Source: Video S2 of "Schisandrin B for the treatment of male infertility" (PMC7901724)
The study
The authors test schisandrin B (SB), a compound from the traditional prescription Wuzi Yanzong-Pill (WP), in Balb/c mice with modelled oligoasthenospermia (OM), a male-infertility condition defined by sperm number and motility. They examine testis tissue, sperm and fertility.

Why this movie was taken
Videos S1-S5 are the dynamic recordings behind the sperm-number images of five groups: normal, untreated OM, and OM given testosterone propionate (TP), WP or SB for 2 weeks. The file has no descriptive caption and the frames have no label. If the videos follow the order in which the groups are listed, this one is untreated OM, but that is not confirmed. Samples are from the cauda epididymidis, viewed with a Suiplus Semen Analysis Automatic Detection System. It is a single panel; sperm appear bright on a dark background, and no fluorescent marker is described. Frame interval, duration and scale are not given; 540 frames.

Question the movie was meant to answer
How many sperm are in the field, and how many of them move, and in what way?

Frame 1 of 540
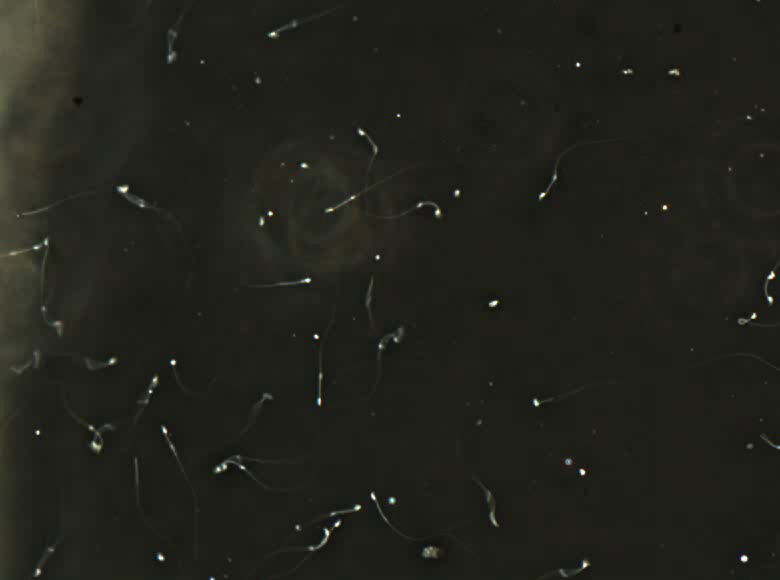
These are mouse sperm released from the cauda epididymidis, where they are stored after maturing. Each cell has a compact head carrying the DNA and a single flagellum: a mitochondria-packed midpiece, then a long principal piece. Dynein motors slide the axonemal microtubules using ATP, and the bends this makes travel down the tail and push the cell forward. In mice, cauda sperm are held quiet in the duct and start beating when diluted into medium. The recording tests both halves of the oligoasthenospermia definition, how many sperm there are and how well they swim; which treatment group this is remains unconfirmed.

Between 35 and 40 sperm lie sparsely and unevenly across the field, mostly as single cells. At lower left two lie with their heads touching, and a few others cross. Several tails are sharp and nearly straight, while others show a smeared or doubled midpiece behind a bright head, which suggests they were beating during the exposure. One frame cannot separate progressive swimmers from cells beating in place. Some flagella bend sharply near a bright bead partway along, probably a retained cytoplasmic droplet at the end of the midpiece. One flagellum left of centre ends in a small round bead, with neither a hook-shaped head nor a thick midpiece. The many tailless bright specks may be shed droplets, detached heads or debris, so they should not be counted as sperm.

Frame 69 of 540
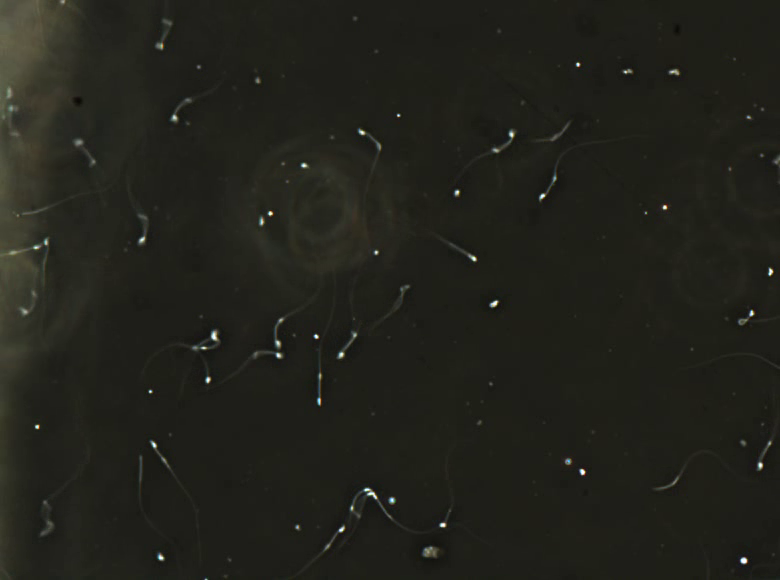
Most of these sperm are motile and many are progressive, so their axonemes still turn ATP into propulsive bending. Free cells cover several head lengths or more between sampled frames while most specks stay put, which rules out bulk flow as the cause. A sharp, straight outline was a poor sign of immotility in the first note, because a fast central swimmer looked that way.

Roughly a third of the sperm hold their place, among them a rigidly straight cell, one sharply bent at the midpiece and a detached-looking tail. They may be dead, damaged or stuck to the glass.

The two sperm touching at the head travel together past an immotile neighbour, with two midpieces beating behind. The bead-fronted flagellum swims a full tight circle, bumps their heads on the way and curves off again, so it can beat without a visible midpiece.

Near the lower edge, two motile sperm reach an immotile sperm's head one after the other, at about frames 8 and 32. Their own heads then stay side by side there while both midpieces beat, so they push without progressing and may be sticking to each other, to that cell, or to both. The count is 35 to 40, with cells crossing the borders. Without a time scale, speed cannot be graded.

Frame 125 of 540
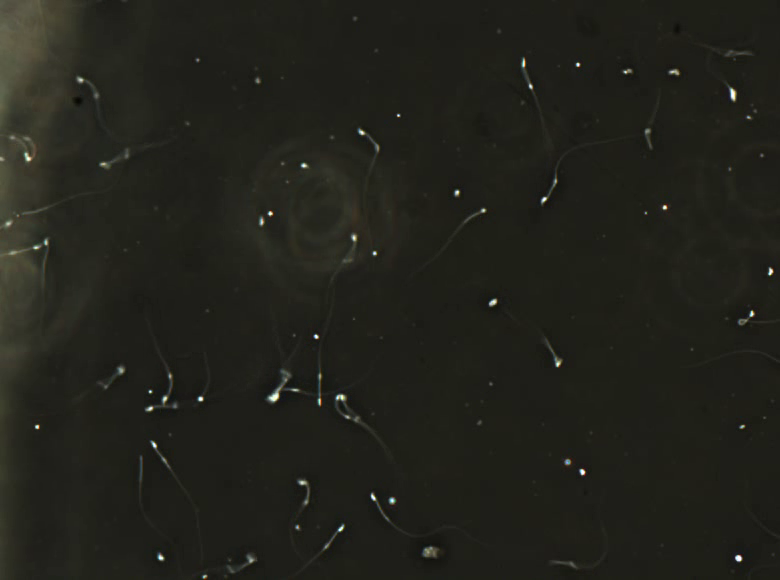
A third sperm joins the bound pair. It swims toward the pair from the opposite side, meets their heads at about frame 99, and swings round until by frame 117-126 three midpieces beat from one cluster of heads. Head contact held through this turn favours adhesion over overlap at different depths.

Near the lower edge, the two sperm pressed against an immotile head lift off it at about frame 88. Their heads stay together and both midpieces beat as they swim up toward the centre, so they have bound each other rather than the immotile cell. In other work mouse sperm also attach in duos and trios at the head (PMC4354980).

The bead-fronted flagellum left of centre circles again, pointing down, left, up, right and down, and ends close to where it began. That implies a bend stronger on one side; raised calcium can do this in mouse sperm, but in other work a sperm that merely stops rolling also circles (PMC4354980). Two free sperm cross and then separate along gently curved paths, so contact alone does not make cells stick. The rigid and bent cells still have not moved, consistent with inactive axonemes.

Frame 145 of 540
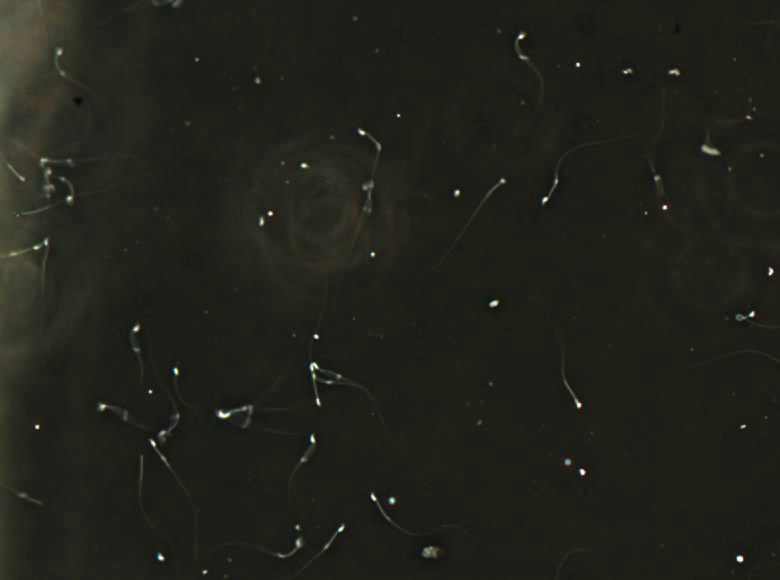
The three bound sperm keep beating and swim as one unit. They turn from head-down to head-left and advance about a midpiece length or more, with three tails splaying apart behind a shared bright head cluster. Contact surviving this turn supports true head-to-head adhesion.

The second bound group, the two sperm that left the immotile cell near the lower edge, reaches the centre and runs into the rigid straight cell at about frames 133-139. Their joined heads press on its flagellum just beyond the midpiece and tilt it by roughly 10 degrees while its own head stays put. That immotile cell is therefore pushed passively, and perhaps held to the glass only by its head.

The bead-fronted circler goes from pointing down through left to up, in the same clockwise sense as before. A repeated turn argues for a lasting bias in its beat rather than a chance collision, though the frames cannot show whether calcium, structure or failure to roll causes it. Other sperm progress along straight or gently curved paths.

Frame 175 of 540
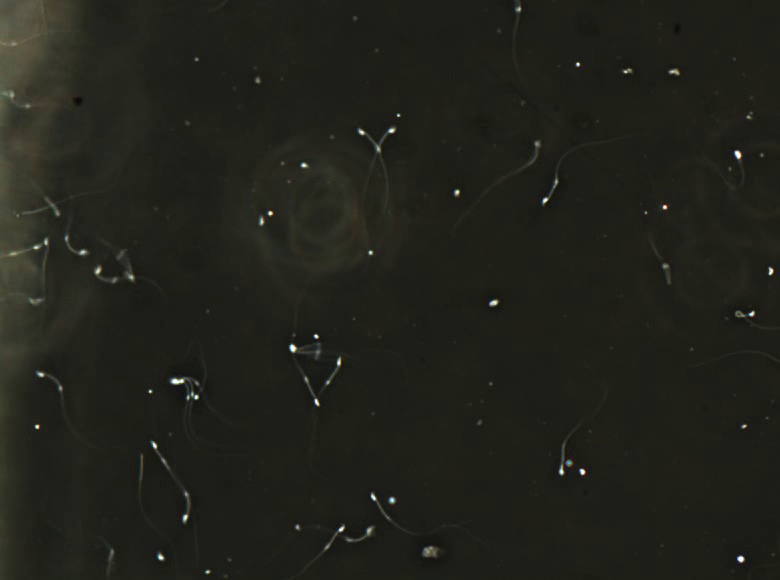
The three bound sperm keep swimming as one unit: their shared head contact holds while the tails swing from trailing sideways to trailing downward. Their net advance is somewhat shorter than that of several free neighbours, so extra flagella give no visible gain, probably because the beats are not aligned. The bead-fronted circler continues from up through right to downward and then passes close beside this group.

At the centre, the second bound group, a pair, keeps pushing the rigid cell, tilting it about 15 degrees further around a fixed head. That supports tethering at the head. The pair's heads slip a little farther along that tail, so they are probably pressing on it rather than glued to it.

Most other contacts are transient. Two sperm approaching head-on left of centre begin sliding past each other, another swims up past the sharply bent cell, and one crosses an immotile head near the lower edge. Binding is therefore selective, though its molecular basis is not visible. Other immotile cells have not moved.

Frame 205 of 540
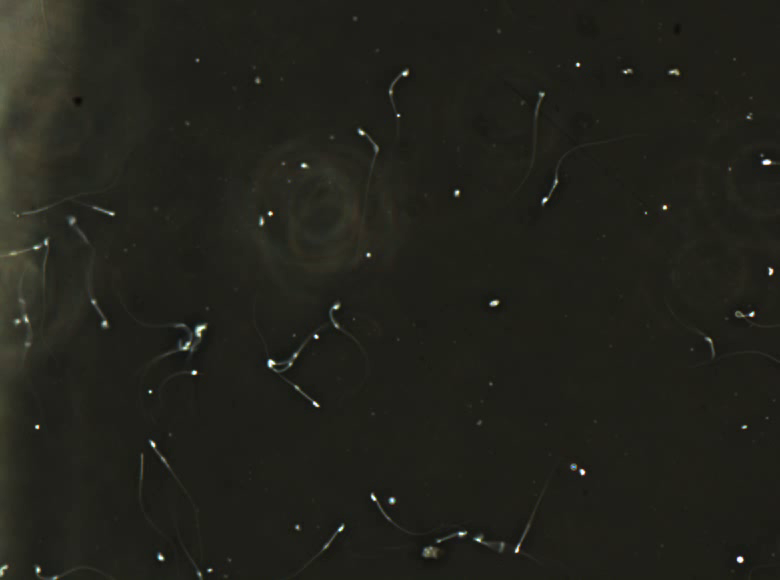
The three bound sperm keep their head contact through another turn, from head-left to head-up and then slightly right, the same clockwise sense as their earlier turn and the circler's. The bead-fronted circler rides along their midpieces as it turns from left through up to right, then lies below them, still a separate cell. So the circler passes through the group's tails without joining.

One of the two sperm that met head-on has slid free and swum into this group, and its head and midpiece now lie among theirs. It may be recruited, but only continued shared movement would distinguish binding from collision.

At the centre, the bound pair has swung the rigid cell roughly 25 degrees further around its fixed head, with two midpieces thrusting behind the joined heads. Those heads sit slightly farther out along the rigid tail than before, so they act as a pusher on a lever. Another swimmer that had crossed the tethered head has moved away freely.

Near the left border, a rod-fronted cell glides slowly with a low-amplitude beat. The rod has about the length and width of a midpiece and carries no visible head, so this is probably a headless sperm, though a head seen edge-on is possible. The sharply bent cell remains still.

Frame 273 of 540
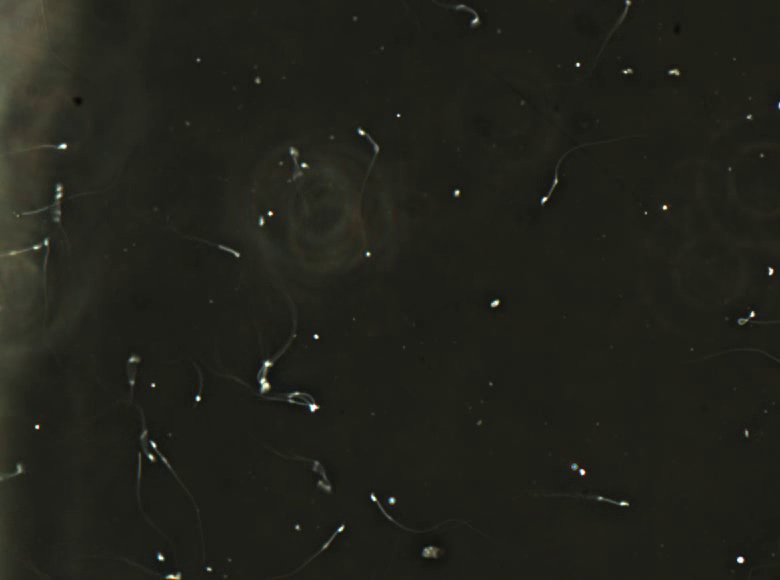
The bound trio continues as one motor, turning from head-up through right to head-down with heads still joined and three flagella fanned out behind. The sperm that might have been recruited swam out by about frame 213, so it only collided; stable binding remains limited to these cells. The trio now lies against the rigid cell's tail, though contact there may be only overlap.

The bead-fronted circler, which did not join them, completes another loop in the same sense in about 51 frames, close to its earlier pace of 47 to 50, as expected from a steady asymmetric beat.

At the centre, the bound pair turns the rigid cell roughly 25 to 30 degrees further, nearly all of it by frame 235. The pair's heads then slide back along that tail and midpiece to the tethered head, which they reach by about frame 271. They were therefore pushing along it, not stuck to it. The pair's own heading swings from left through down to right, the opposite sense to the trio, so turning bias differs between bound groups. Several progressive swimmers have left and others have entered.

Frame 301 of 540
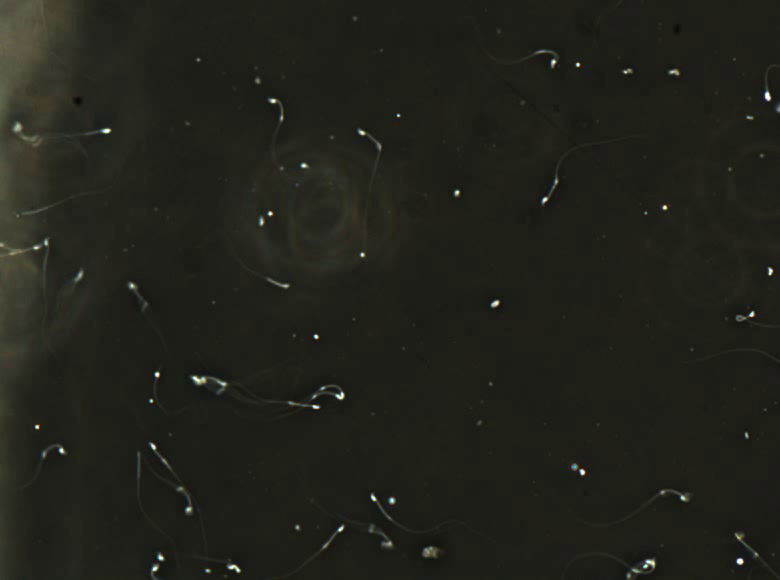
The bound trio completes a slow loop as one unit, swinging from head-down to head-left, the direction it faced about 156 frames ago. The bead-fronted circler goes from pointing down through left to up in 28 frames, half a turn, a little slower than its earlier loops. Both turn clockwise, so the trio may share a similar bias or surface effect, while poorly aligned thrusts and added drag probably make its turn slower and wider. As its heads moved clear, the trio's contact with the rigid cell proved to be passing overlap.

At the centre, the bound pair slides past the tethered head, which stays put, and its two midpieces arch together beyond it. It was therefore guided or obstructed by the immotile cell rather than glued to it, though their tails still overlap. The pair keeps turning counterclockwise, so the nearby glass does not bias every group the same way.

Near the left border, two progressive sperm pass each other without joining; another slides along an immotile tail. New swimmers enter.

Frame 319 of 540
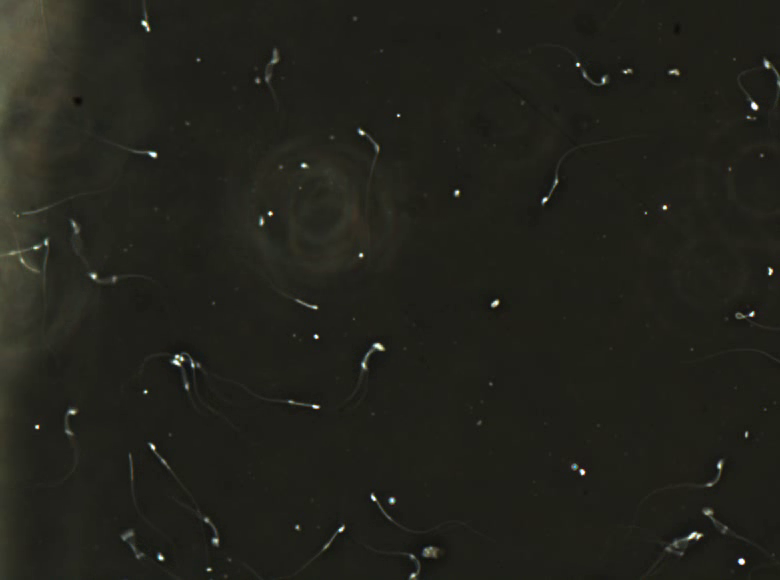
The bead-fronted circler turns from up toward the right, again in its usual sense, and this time runs into the bound trio head-on. Its bead reaches their heads by about frame 311 and is still among them at frame 319, with its thin tail curving away on the far side while the trio swings from head-left to head-up. About eight frames of contact could be the start of binding or a collision, as with the earlier swimmer. Facing against the group, it probably opposes their thrust.

At the centre, the bound pair turns head-up and swims clear of the tethered cell with its two heads still together, confirming guidance or obstruction rather than adhesion to that cell. The immotile cell's head and midpiece now hold their angle, so its rotation of about 80 degrees came from the pair's push, not from its own axoneme.

Most free sperm keep progressing in varied directions, and the sharply bent cell stays still.

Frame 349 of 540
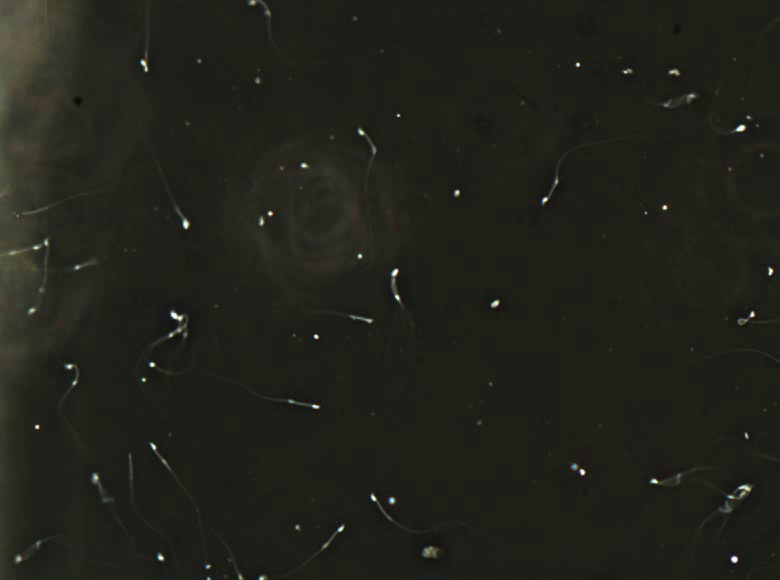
The bound trio does not gain a member: the bead-fronted circler slides off their heads by about frame 323, passes along their midpieces and ends pointing left behind them, so this was only a collision. From right through down to left it makes about half a turn in 30 frames, its usual sense. Its beat bias therefore survives the contact, and neither surface held the other.

The trio keeps its head contact and advances about a midpiece length upward, with three midpieces visible behind the heads, while its tails swing from trailing down-right to down-left.

The bound pair freed earlier at the centre progresses upward with two parallel midpieces, its heads swinging from side to side as one. Above the tethered cell, the rod-fronted, apparently headless cell continues its slow, nearly straight glide, so it stays propulsive.

Near the lower right, another bound group advances together, with three midpieces fanning from one cluster of heads; a free sperm swims through it without joining. Head-to-head binding is therefore not unique to one group. The tethered and sharply bent cells stay still.

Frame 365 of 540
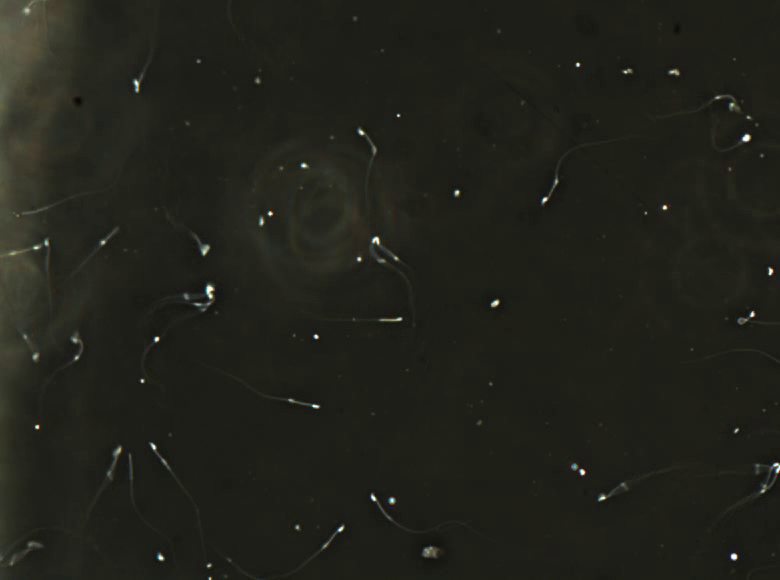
The bound trio still moves as one unit, advancing up and rightward with heads joined and midpieces beating behind. It covers about as much ground as several free swimmers nearby, so the shorter advance I noted earlier is not a constant cost of binding; the thrusts probably align better on this straighter stretch. A free sperm swimming down toward their heads has not yet reached them.

The bead-fronted circler leaves their tails and turns from left to up, slightly more than a quarter turn in 16 frames, near its recent pace of about 56 frames per loop.

That sense of turning is not universal. The central bound pair, two midpieces still parallel, veers up-left, counterclockwise, and a single swimmer near the left border turns from right toward up-right, also the opposite way. A surface effect acting alike on every cell is therefore less likely. In other work, mouse sperm that do not roll circle one way or the other according to which cheek faces the viewer (PMC4354980), and bound cells may be hindered from rolling, so differing orientation could explain both senses.

The lower-right group keeps its head contact as it nears the border, with three midpieces still visible. The tethered and bent cells stay still.

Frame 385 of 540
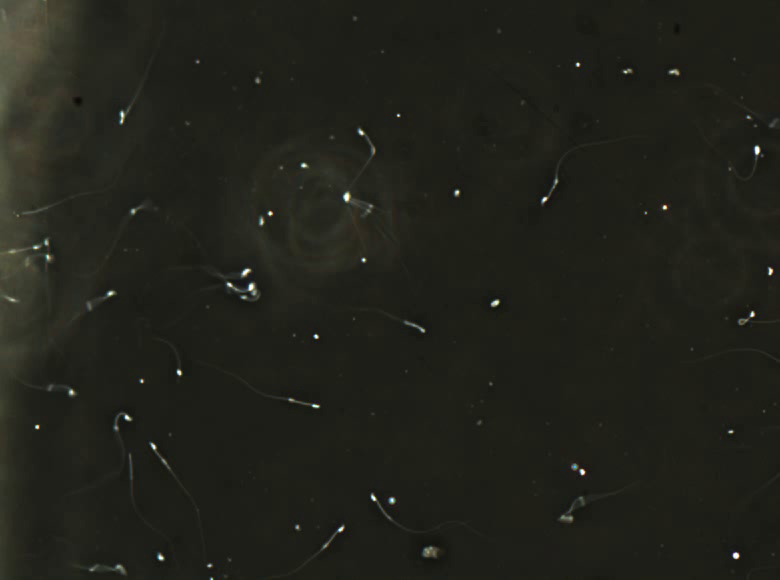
The bound trio keeps swimming as one unit, heads joined, moving steadily toward the head side with tails splayed behind. The free sperm approaching it drives its head against theirs by about frame 376. It then swings away and back with its own beat, apart at 379, touching at 382 and apart again at 385. Two earlier contacts ended as collisions, so this is not yet recruitment.

At the centre, the bound pair reaches the tail of the sharply bent cell and pushes it aside, while that cell's head and midpiece stay put. The bent cell's axoneme therefore seems inactive: its tail yields passively to its neighbours' thrust, and its front end is probably stuck to the glass.

The bead-fronted circler turns from up through right to down in its usual sense, at a pace fitting its earlier loops. A sperm at lower left hooks its midpiece strongly to alternate sides and still gains between one and two midpiece lengths, so strong bending here accompanies progress. The lower-right group leaves the field, so its binding cannot be tested further.

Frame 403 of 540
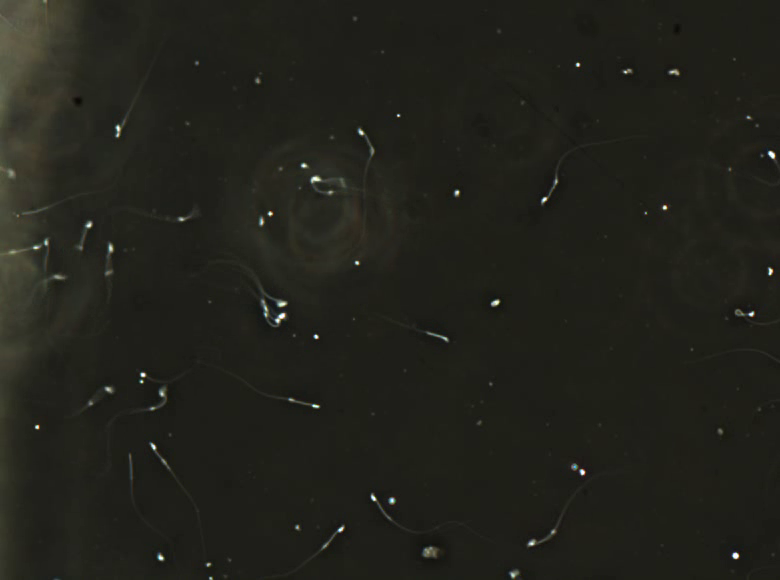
The bound trio still swims as one unit, curving from head-right to down-right, with the sperm that drove into it keeping pace alongside. No cell leaves, and four sperm now travel together, but the newcomer's head rides apart on the outer side. Its spacing from the others opens and closes with the beat for about 28 frames after first contact, so a loose attachment or a longer collision is more likely than firm binding. A midpiece hooked tightly around the trio's heads probably spends some of its thrust sideways.

At the centre, the bound pair passes left and releases the sharply bent cell's tail, which swings back to hang straight down without beating. That fits elastic recoil of an inactive flagellum.

The bead-fronted circler turns from down to left, at its usual pace, and a hooking sperm at lower left bumps its front without stopping the turn. Near the left border, a sperm turns the opposite way, from right to up, so turning bias does vary between cells. The strongly hooking sperm gains another one to two midpiece lengths.

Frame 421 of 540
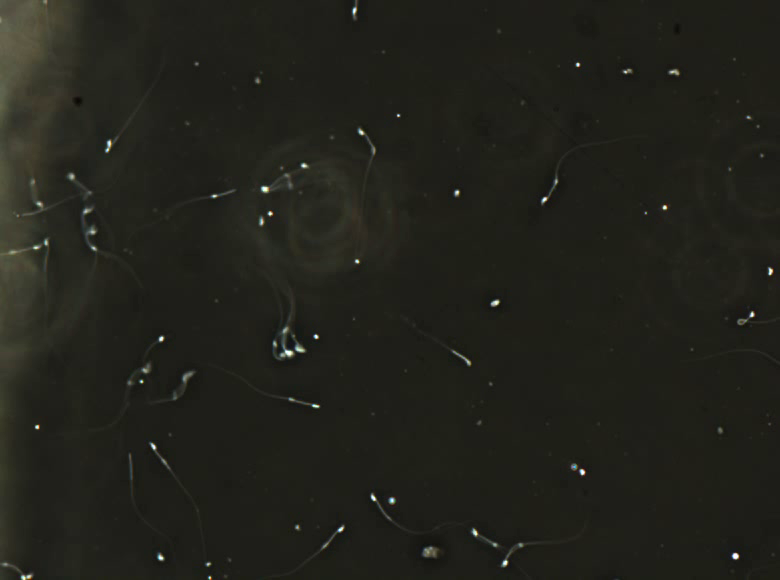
The bound trio and its follower still travel as four sperm about 46 frames after first contact, turning from head-down-right to head-down, the trio's usual sense. The follower's head keeps spreading away from the other heads and closing again while all the tails stream back together. The trio's heads do not part in this way, so the newcomer is held loosely at most, perhaps only by entangled or aligned tails; no molecule that could hold it is visible.

The bead-fronted circler turns from left to up-right, about a third of a loop in 18 frames, in its usual sense. Another swimmer runs into its tail without visibly stopping this turn.

Near the left border, three progressive sperm converge and line up head to tail. This may be another association, but a few frames of contact could be a chance meeting. Toward the lower edge, two swimmers cross closely and each keeps its heading, so most contacts still do not bind. The sharply bent cell stays still, and swimmers continue to enter and leave.

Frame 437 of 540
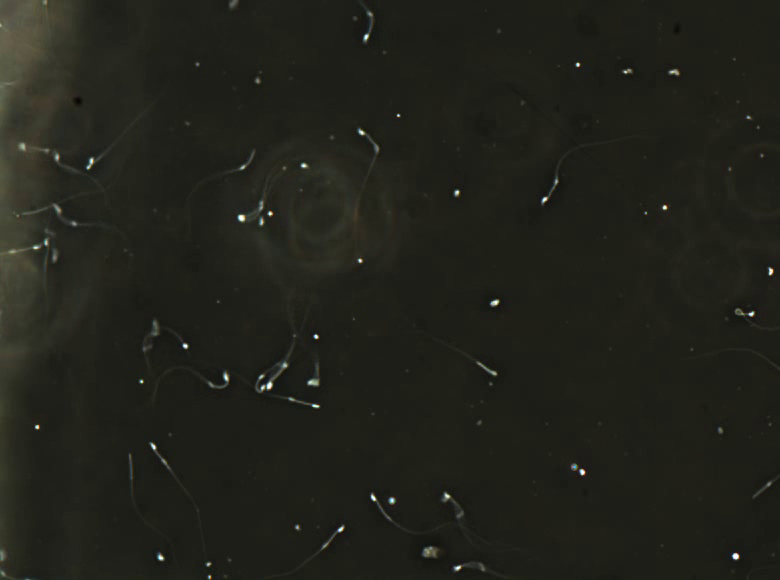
The bound group loses its follower and is a trio again. The outer head, which had never stayed against the others, pulls away by about frame 424 and swims down beside the trio on its own, with only the tails still crossing. That head keeps its place on the outer side throughout, so this is almost certainly the newcomer. Its roughly 50 frames of company were therefore a weak attachment or a long collision, ended when its own thrust diverged. The three original heads stay joined, one midpiece hooked tightly around them, and turn down-left in the usual sense.

The sperm lined up near the left border slide apart, so that was a chance meeting. Two others near the lower edge part too.

The bead-fronted circler turns from up-right to down-right, over a quarter loop in 16 frames, keeping its pace. Farther up, the bound pair, now past the bent cell, curves from left toward down-left, the opposite sense. The sharply bent cell stays still.

